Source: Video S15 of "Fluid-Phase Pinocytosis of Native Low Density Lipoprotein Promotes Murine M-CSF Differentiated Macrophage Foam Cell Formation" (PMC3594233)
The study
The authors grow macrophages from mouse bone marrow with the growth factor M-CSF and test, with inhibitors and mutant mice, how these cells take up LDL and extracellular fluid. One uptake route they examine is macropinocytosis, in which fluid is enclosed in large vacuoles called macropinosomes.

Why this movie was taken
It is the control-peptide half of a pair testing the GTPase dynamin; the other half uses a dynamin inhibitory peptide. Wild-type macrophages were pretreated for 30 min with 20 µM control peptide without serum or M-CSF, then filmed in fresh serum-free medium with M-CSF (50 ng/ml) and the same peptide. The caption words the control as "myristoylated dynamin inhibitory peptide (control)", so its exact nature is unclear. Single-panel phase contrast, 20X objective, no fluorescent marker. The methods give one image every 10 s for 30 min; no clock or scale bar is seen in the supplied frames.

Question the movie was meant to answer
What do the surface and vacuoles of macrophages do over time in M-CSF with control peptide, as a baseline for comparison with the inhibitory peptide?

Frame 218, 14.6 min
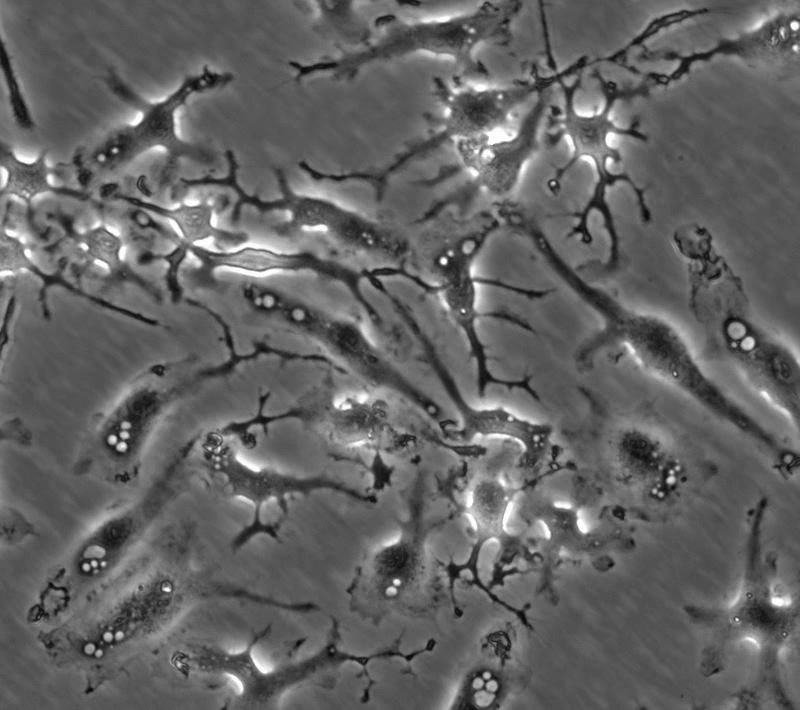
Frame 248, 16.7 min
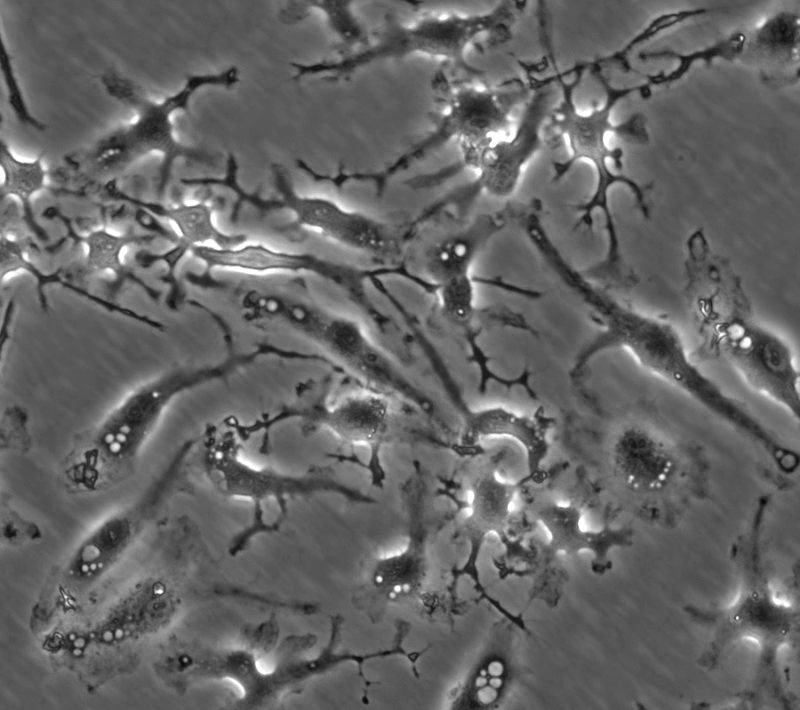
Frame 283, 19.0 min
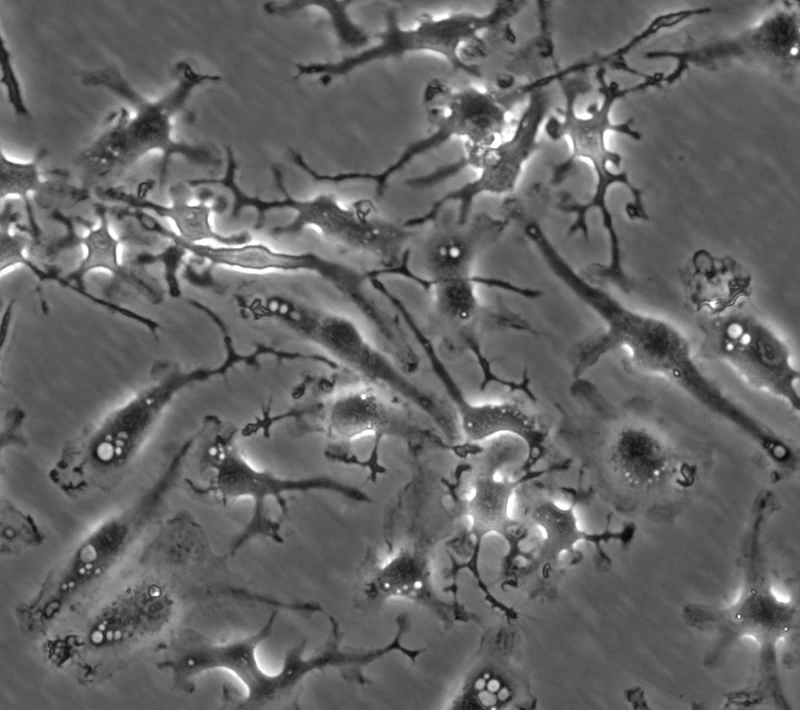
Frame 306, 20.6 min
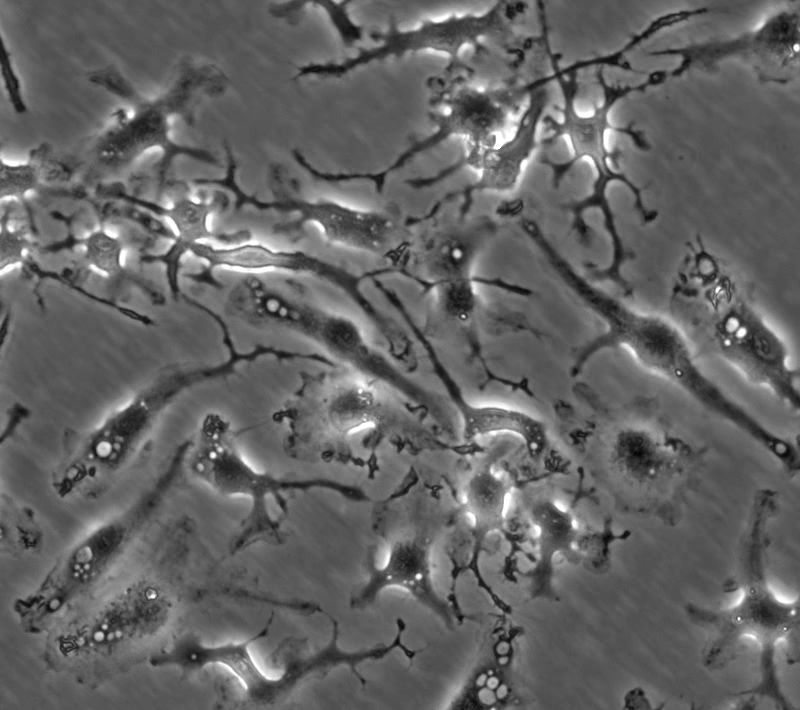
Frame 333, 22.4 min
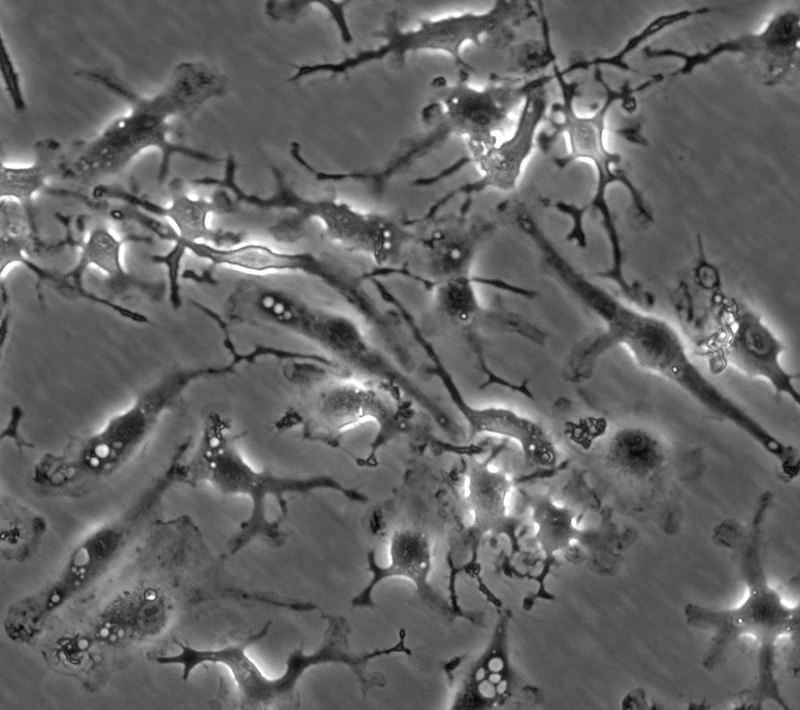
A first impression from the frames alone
Two separate macrophages move their uptake site to the opposite side of the body at about the same time, both toward the central group. The frames show the spread cell ruffling and holding vacuoles on its outer side until about 16-17 min. Its body is almost free of large vacuoles near 20.6 min, and from about 21.4 min a crumpled mass and later vacuoles lie on the side facing the central cells, staying there to 30 min. The narrow-necked cell makes its early vacuoles on its lower side, then folds and fills on its upper side from about 21-25 min. The notes treat only the narrow-necked cell as a switch. From other work, PI3-kinase/Rac fronts can collapse and re-form. A shared cue from neighbours, or local depletion of M-CSF, is inference. Two cells may coincide by chance.

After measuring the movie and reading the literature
Two macrophages flip their fluid-swallowing side
In one movie, two of ten macrophages that could be followed stopped ruffling mainly on one side and began making fluid vacuoles on another side within a couple of minutes of each other, but they did not aim clearly at their neighbours and nothing shows that the two events were linked.

The test that would show a shared cue, switch times and directions across many cells, could not be run: there are two events, in 2 of 10 followable cells of one movie. Seven others keep one side and one is two-ended.

Macrophages given M-CSF ruffle at their edge, and some ruffles close into bright fluid vacuoles that move toward the nucleus. The first reader claimed that two cells, on either side of a compact group, swap sides together, toward the group.

The swaps are real. In the spread cell, folds lie mainly to the lower right for 15 minutes, wander downward and back, and then appear on the left. Direction goes from about -50 to about +165 degrees, and vacuoles from -37 to +156. For about a minute both sites are active (frames 292-307). Few vacuoles lie near the nucleus from 21 to 24 minutes; new ones then line up from the left-hand mass to this cell's own nucleus, so the mass is probably its own. The old side is not wholly silent: weak folds return, up to 27.7 minutes.

The narrow-necked cell makes vacuoles below its nucleus until 17 minutes. Its upper neck spreads into a sheet, folds from 19 to 20.5 minutes, and delivers a large vacuole above the nucleus near 25 minutes. In the last frames the lower end ruffles again. My automatic measure failed on this cell, so it rests on the eye.

The new sites start within about one to two minutes of each other. 'Toward the group' is weak: they miss its bearing by 30-50 and 55-80 degrees, and a cell leaving an outward side has little choice but to turn inward. By simple calculation two random onsets match this closely about 8-15% of the time, before correcting for choosing the pair afterwards. Drift does not explain it, and the brief focus loss is earlier. Cause and mechanism are untested.

The other movies cannot settle it. No clean flip was found in five, but only S5 was examined at cell level, with one looser shift; the rest were too crowded.

In the passages searched, the paper uses this movie only to show that a dynamin peptide blocks macropinocytosis; Figures 1 and 7 do not show the pair. Opposite-side switching is described in confined cancer cells, competing PI3K/Rac fronts in neutrophil-like cells, and macropinosomes arise from ruffles (abstracts). This is a macrophage instance of known front switching, with coincidence the likeliest reason for the shared timing.

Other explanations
1) Shared local cue from the central cells, or local M-CSF depletion (about 7%). For: similar onset; both new sites lie more on the group's side than the old ones. Against: bearings miss by 30-80 deg, a cell leaving its outward side must turn more or less inward, B later ruffles below again. Depletion near cells would predict turning outward. Untested.
2) Field-wide event such as focus or temperature (about 4%). Against: negligible drift, the focus loss is 6 min earlier, 8 of 10 followed cells do not flip.
3) A's new mass belongs to a neighbour (about 4%). Against: vacuoles approach A's nucleus and the curved cell's tip folds separately. Thin overlapping sheets cannot be fully separated in phase contrast.
4) Direct contact with a neighbour's process (about 5%). Possible in both cells, which touch or nearly touch neighbours; contact order was not measured.

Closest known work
PMC7153896 (opened, passages) is nearest: MDA-MB-231 cells on short lanes lose one lamellipodium and spontaneously form one at the opposite end; it adds that unconfined cells redirect lamellipodia or show several competing ones. Same: opposite-side switching without an applied cue. Differs: cancer line, confinement, a 10 min imaging interval over hours, no macropinosomes.
PMC10553818 (opened, passages): in neutrophil-like cells PI3K/Rac fronts compete winner-take-all, with local negative feedback on Rac. Differs: optogenetic drive, no vacuoles.
PMC8595366 (not opened, abstract): multi-step reversal of HL-60 cells in channels.
PMC8355319 and PMC4310286 (not opened, abstracts): macropinosomes arise from PI3K-rich ruffles, and M-CSF-stimulated macrophages show PIP3 during macropinocytosis.
Left as new: the side from which vacuoles enter moves with the ruffles in two macrophages of one movie. This is expected from the above.

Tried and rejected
Automatic polar map for the narrow-necked cell: mean directions of -33 to 15 deg throughout, no flip seen; neighbours' dark processes and halo spots dominate it, so B rests on eye dating. Three-colour fold maps of all movies: too crowded. S5 candidate near x 690, y 155: vacuoles shift from top to lower right but folds occur on several sides throughout, so not counted. In the main movie the lower-left-of-centre and top cells lose vacuoles rather than flip, and a cell near x 470, y 100 gains vacuoles late but is too crowded to score. My first wording that no folds passed through lower angles was wrong and is withdrawn.

